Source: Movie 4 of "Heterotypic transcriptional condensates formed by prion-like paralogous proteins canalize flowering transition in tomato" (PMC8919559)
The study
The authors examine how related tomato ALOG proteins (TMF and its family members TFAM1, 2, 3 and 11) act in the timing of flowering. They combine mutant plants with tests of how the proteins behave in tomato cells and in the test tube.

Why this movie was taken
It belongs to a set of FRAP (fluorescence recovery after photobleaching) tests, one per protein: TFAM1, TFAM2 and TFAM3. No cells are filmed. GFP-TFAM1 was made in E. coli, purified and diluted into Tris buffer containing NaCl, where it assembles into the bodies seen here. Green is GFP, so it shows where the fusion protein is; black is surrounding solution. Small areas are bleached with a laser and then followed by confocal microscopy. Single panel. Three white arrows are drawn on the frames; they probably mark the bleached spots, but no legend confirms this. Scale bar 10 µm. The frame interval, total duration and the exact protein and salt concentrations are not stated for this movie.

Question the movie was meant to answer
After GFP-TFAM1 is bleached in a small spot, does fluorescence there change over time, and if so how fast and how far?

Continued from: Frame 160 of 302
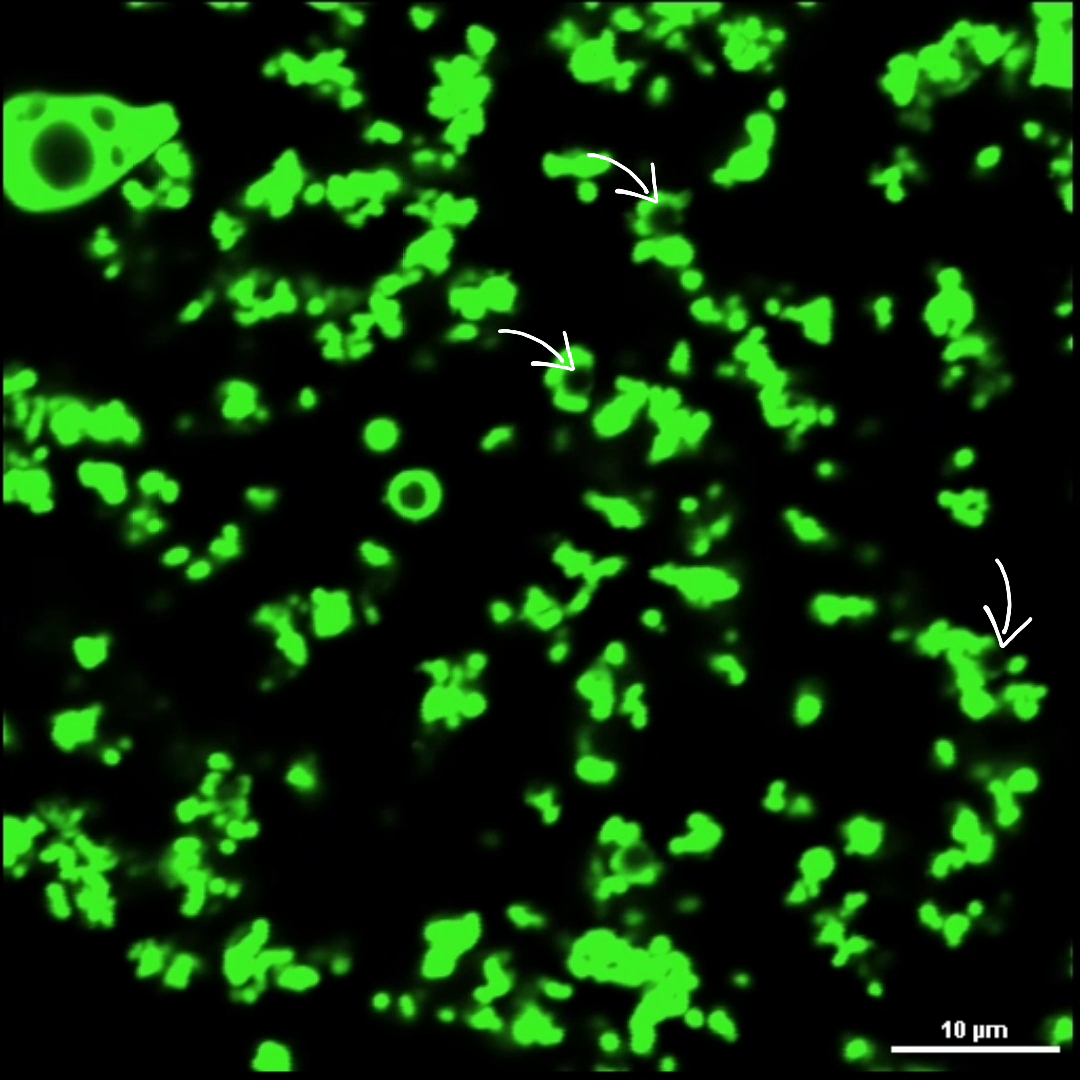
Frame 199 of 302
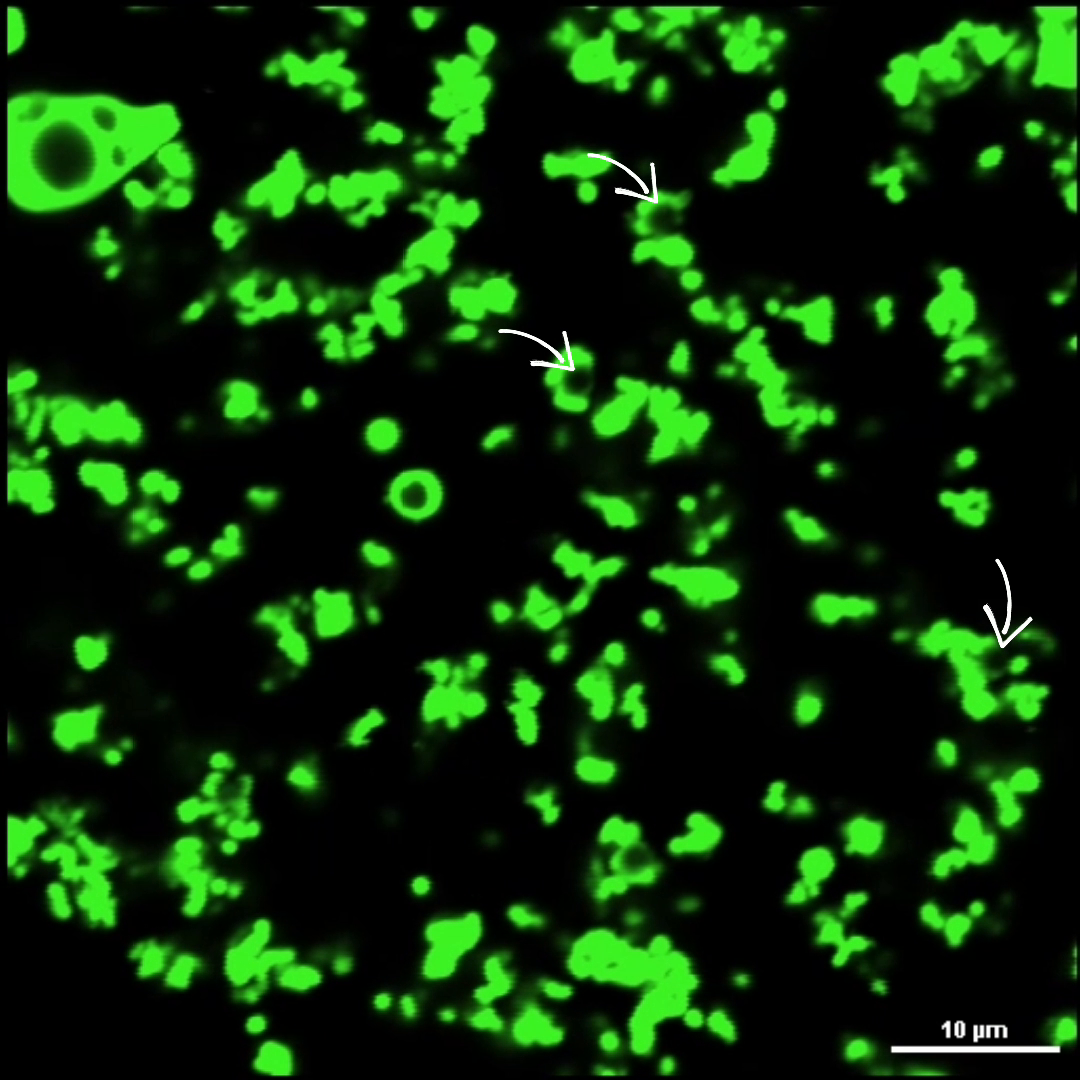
GFP-TFAM1 exchange has nearly stalled: the middle body's spot gains less than 1% of its displayed loss over these 39 frames, reaching just under 10%, and all three regions still look dark beside bright protein. The right-hand site brightens faster towards frame 199, when a dim patch lies just beside it. That patch is probably a slightly out-of-focus assembly arriving from the buffer, because it lies outside the bleached area and the other two sites show no such rise. Its light spills into the bleached spot and would pass for recovery in an intensity trace.

Loose assemblies are also reaching the open buffer in the lower centre. This area is quiet through frame 176, then a faint body appears at frame 179, and bodies differ in position and outline at frames 186 and 193. A small round body is in place by frame 197, and by 199 two elongated, jagged clusters lie nearby. Such changes fit drifting and tumbling of preformed material, although individual bodies cannot be tracked across these gaps. Attached neighbours keep their lobes, so delivery of new assemblies continues without visible coalescence.

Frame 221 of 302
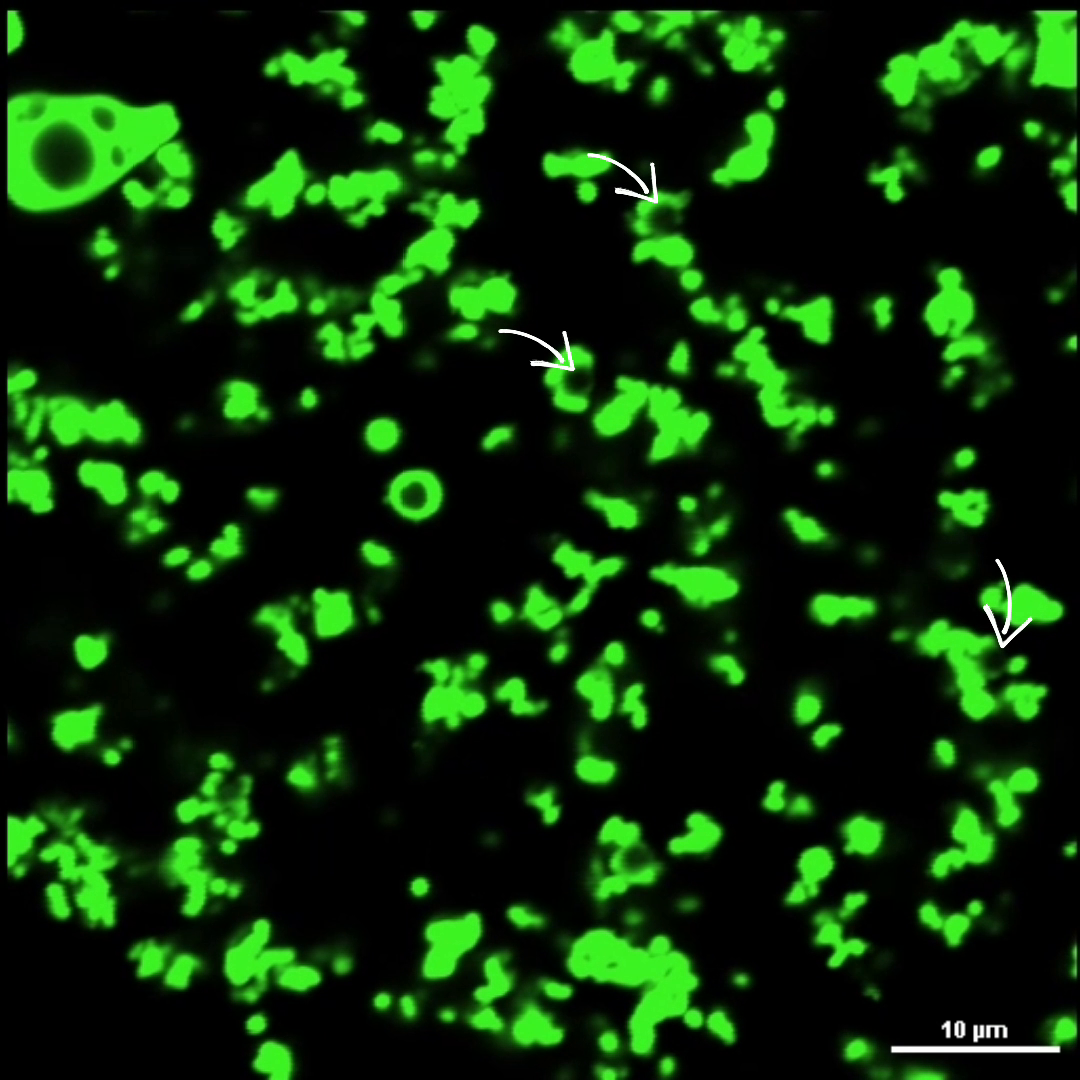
GFP-TFAM1 shows only a trace of further exchange: the bleached regions have regained about 10% of their displayed loss at the lower two sites and still look dark. The dim patch beside the right-hand FRAP site was probably an arriving assembly, as suggested at frame 199, since the extra signal in the spot drops away once the patch leaves. By frame 203 a large lobed body lies next to the site, changing outline by frame 206 and then holding still, as expected if it tilted and stuck. Even this much unbleached TFAM1 close by does not speed the refilling.

Smaller assemblies seem to be captured the same way. In the open buffer below and to the left of that site, a speck at frame 203 and a flattened body at 206 precede a two-lobed body that stays from 209. In the lower centre, one elongated cluster settles into a new orientation by frame 203, while the other gives way to a knobbly group beside an attached body. Lobes and gaps persist, so sticking proceeds without visible coalescence.

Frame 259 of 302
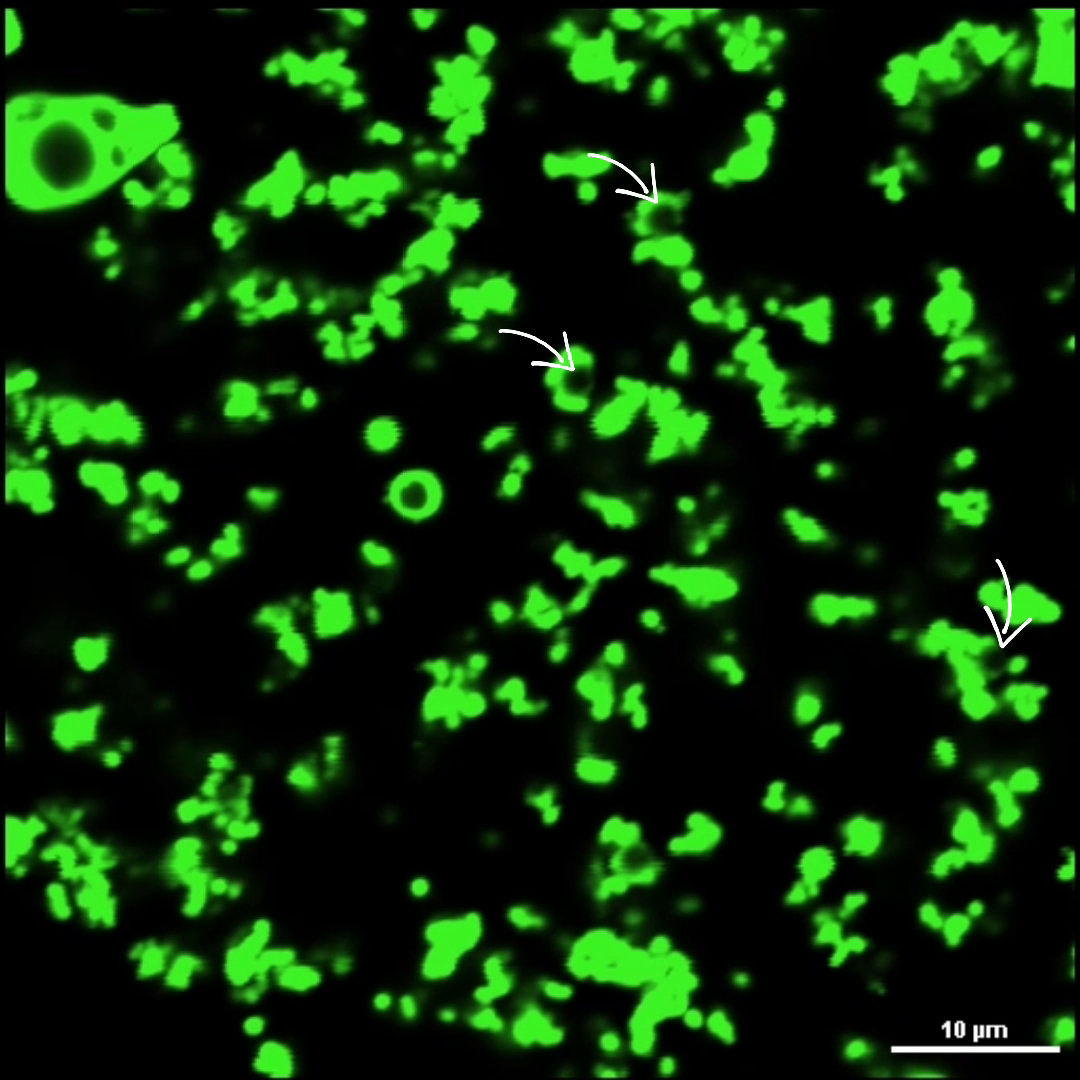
Most GFP-TFAM1 remains locked in its network: 38 frames on, the bleached regions have gained only about half a percent more, and the middle body's thin rim brightens no faster than its spot. Sparse new arrivals make delivery from the buffer easy to separate from molecular exchange, since unbleached assemblies land at full brightness in one step while the bleached spots creep up by tiny amounts.

The central buffer stays quiet through frame 244. A compact body then appears beside the ring-shaped one at frame 245, and from 247 an elongated, two-lobed body occupies the site and persists to 259. It probably tilted as it attached, although replacement by a second body is possible. Another small elongated body appears only at frame 259, farther to the left, so its attachment is unproven. The few arrivals suggest a thinning supply, but earlier lulls ended.

Jagged edges now also appear on long-attached bodies, probably from vibration during scanning, so that feature alone is weaker evidence for free movement than I suggested at frame 22.

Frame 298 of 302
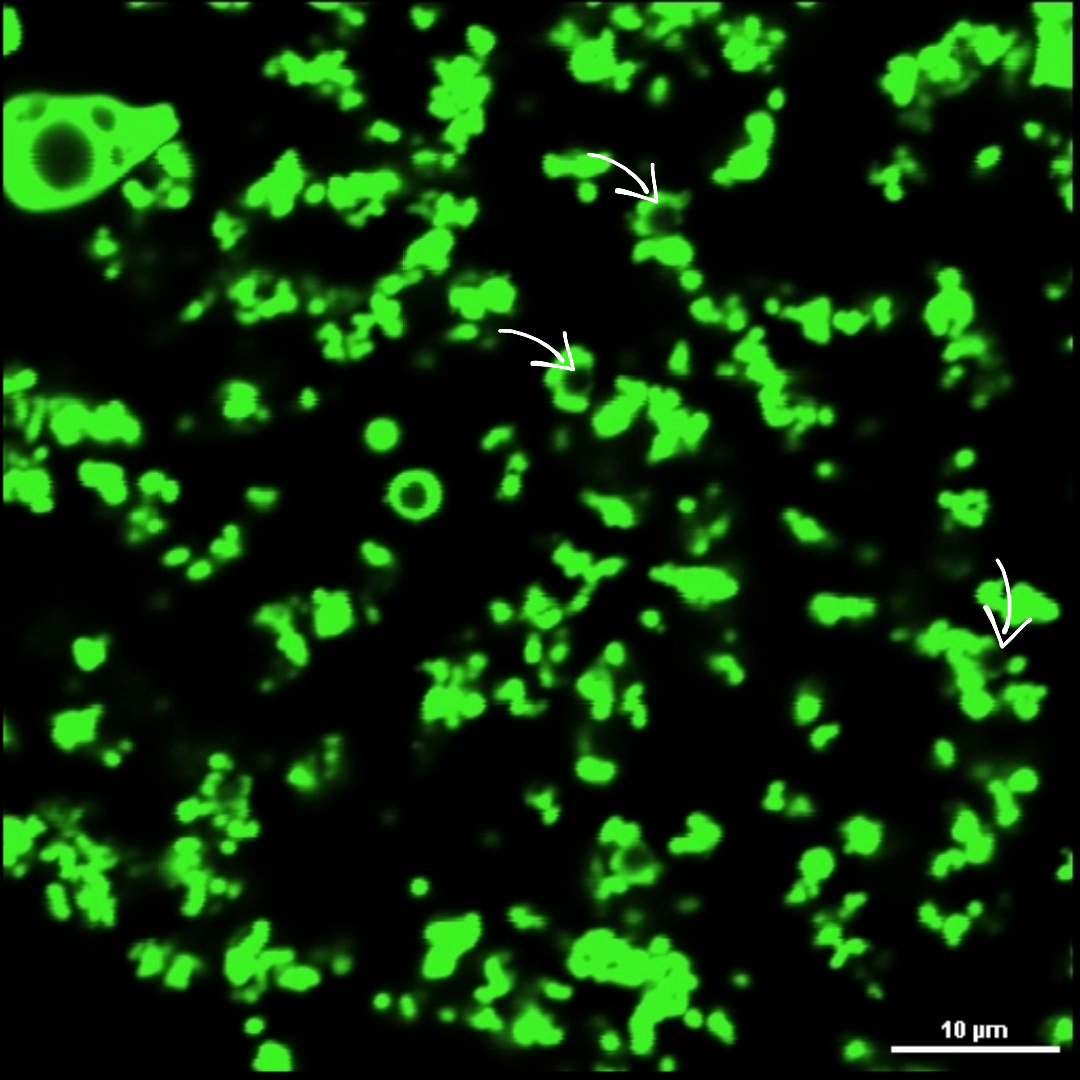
GFP-TFAM1 has recovered only slightly by almost the end of the recording: the lower two bleached sites have regained about 10 to 11% of their displayed loss, and the uppermost about 16%, part of it probably out-of-focus light. Half of that small gain came by about frame 50 at the lower two sites, and the curve is now nearly flat. Most bleached molecules are therefore probably held in a gel-like or solid-like network, with a small fraction that exchanges. These figures are rough, because the unbleached signal is near saturation, and without a frame interval they set no rate. Nor do they show that TFAM1 behaves this way in cells.

Assemblies still arrive singly. At frame 266 a small body fills the gap between two attached bodies at the upper right, and its notched contacts persist through 298 without rounding up. Two small bodies land among the lower-centre clusters by 290 and stay. The two-lobed body near the ring has kept its shape, supporting attachment, whereas the elongated body first seen at 259 is gone, so it was probably only passing through.

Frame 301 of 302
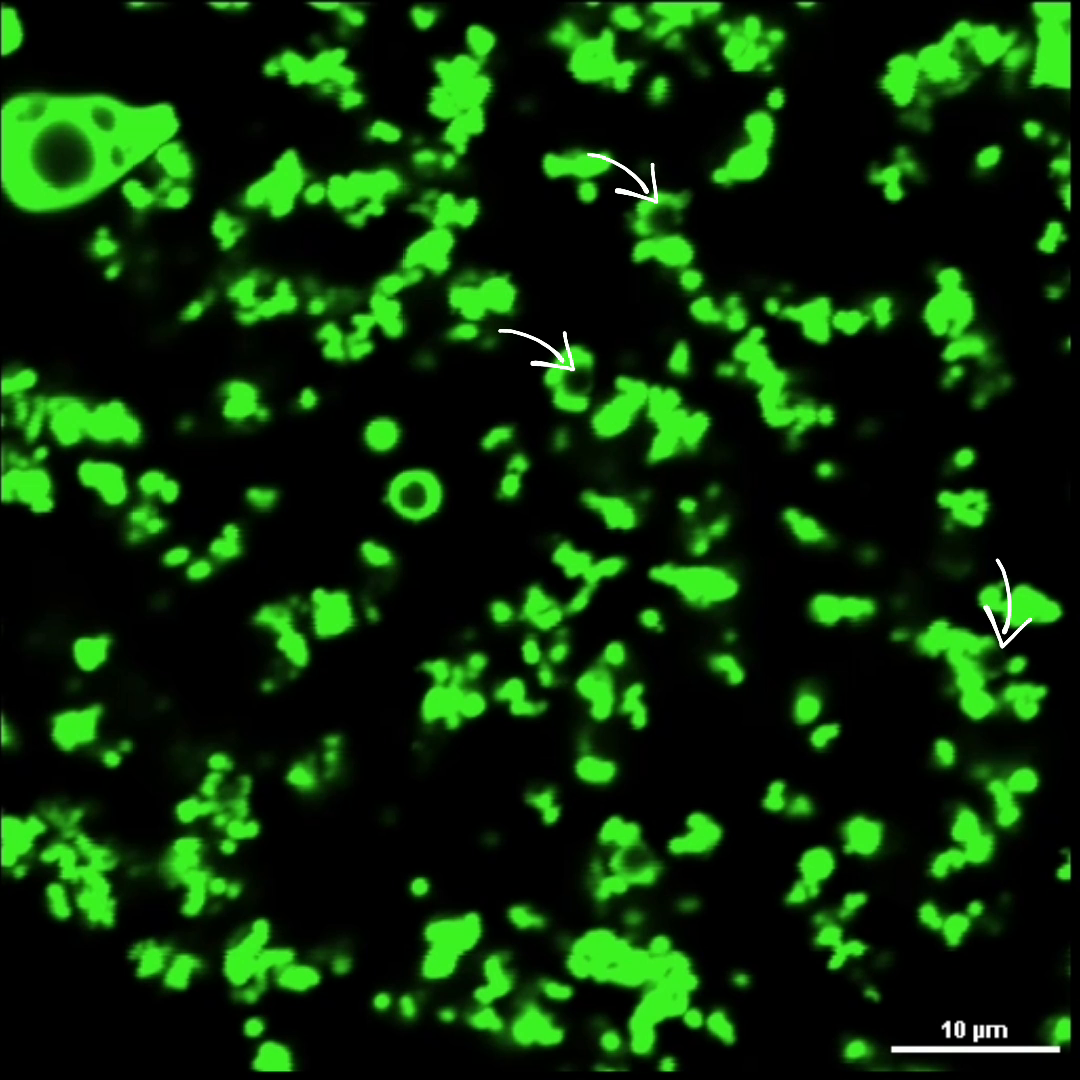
GFP-TFAM1 adds nothing measurable to its small recovery in these last frames, and all three bleached regions still look dark. Frame 300 repeats 299, so only two new images follow frame 298, too few to add much. The recording ends with most of the bleached fluorescence still missing, as expected if most molecules are held in a gel-like or solid-like network.

One small, lobed assembly arrives from the buffer near the upper right edge. It is absent at frame 298, appears full-sized at 299, then shifts by just under 1 µm and changes orientation in the next new image at 301. It is probably still loose or only weakly tethered, unlike the neighbouring bodies, which keep their positions and notched outlines. The supply of ready-made assemblies is therefore not exhausted, even while molecules inside attached bodies exchange little.

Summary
Purified GFP-TFAM1 assembles without DNA, partner proteins or cell machinery, so contacts between fusion molecules in this buffer are enough to concentrate it into dense bodies. Most are lumpy chains and clusters at frame 1; a few are round or hollow. Times are frame numbers only, because no interval is stated; every third frame repeats its neighbour, so the 302 frames hold about 200 images.

By frame 2 the laser had destroyed GFP fluorescence in three spots about 2 µm wide. These still look dark at frame 301, but each brightened slowly, regaining roughly a tenth of its loss. Most molecules are therefore probably held by long-lived contacts in a gel-like or solid-like network, with a small exchanging fraction. Meanwhile, ready-made assemblies kept arriving from the buffer, for example a large cluster at frame 80 and another beside the right-hand FRAP site at frame 203. Many settled, tilted and stuck. Touching bodies kept their notches and cavities kept their shape, with no visible coalescence. Most molecules appeared locked inside bodies, while whole bodies remained free to move until attached.

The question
Fluorescence does change: it returns slightly and ever more slowly. The lower two spots regain about 3 to 4% of their displayed loss by frame 22, 5 to 6% by 61, 8 to 9% by 160 and 10 to 11% by 298. Half of the gain comes by about frame 50, and the curve is nearly flat at the end. The uppermost spot reaches 16%, but includes a step near frame 70 that probably comes from out-of-focus protein. Dark gaps beside unbleached bodies, the ring's hole and the large body's cavity do not brighten, so the gain is not general glare. In the companion TFAM2 movie the same measurement shows a clear refill, to nearly 40% by frame 301, although the frame intervals may differ. "How far" is thus answered roughly, since near-saturated signal makes these fractions approximate; "how fast" is answered only in frames. Spontaneous recovery of GFP could account for part of the gain.

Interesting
1. TFAM1 forms hollow bodies: one is ring-shaped in section and a large one encloses several cavities, all stable from frame 1 to 301. Buffer may have been trapped as the protein set, or a protein shell may have formed. The cavities are clear; their origin is a guess. Z-stacks and imaging from the moment of dilution would test it.

2. Bodies stick without rounding, yet some are round and the large one is smoothly curved. TFAM1 may begin liquid-like and harden with age. A companion movie is titled as fusion of TFAM1 filaments, so slow merging is not excluded. Arrest here is well supported, the earlier liquid state only moderately. FRAP and fusion assays at set ages and salt concentrations, including round bodies, with GFP alone as a control, would test it.

3. The recovered signal rises almost as much at the centre of each spot as at its edge, and the middle body's faint rim brightens only about as much as the spot beside it. Bleached protein may exchange with solution or with layers above and below, rather than sideways through the body; the rim itself is probably incomplete bleaching. Confidence in the route is low. Bleaching a whole body, adding differently labelled TFAM1, or bleaching fixed GFP-TFAM1 would separate exchange from GFP recovery.

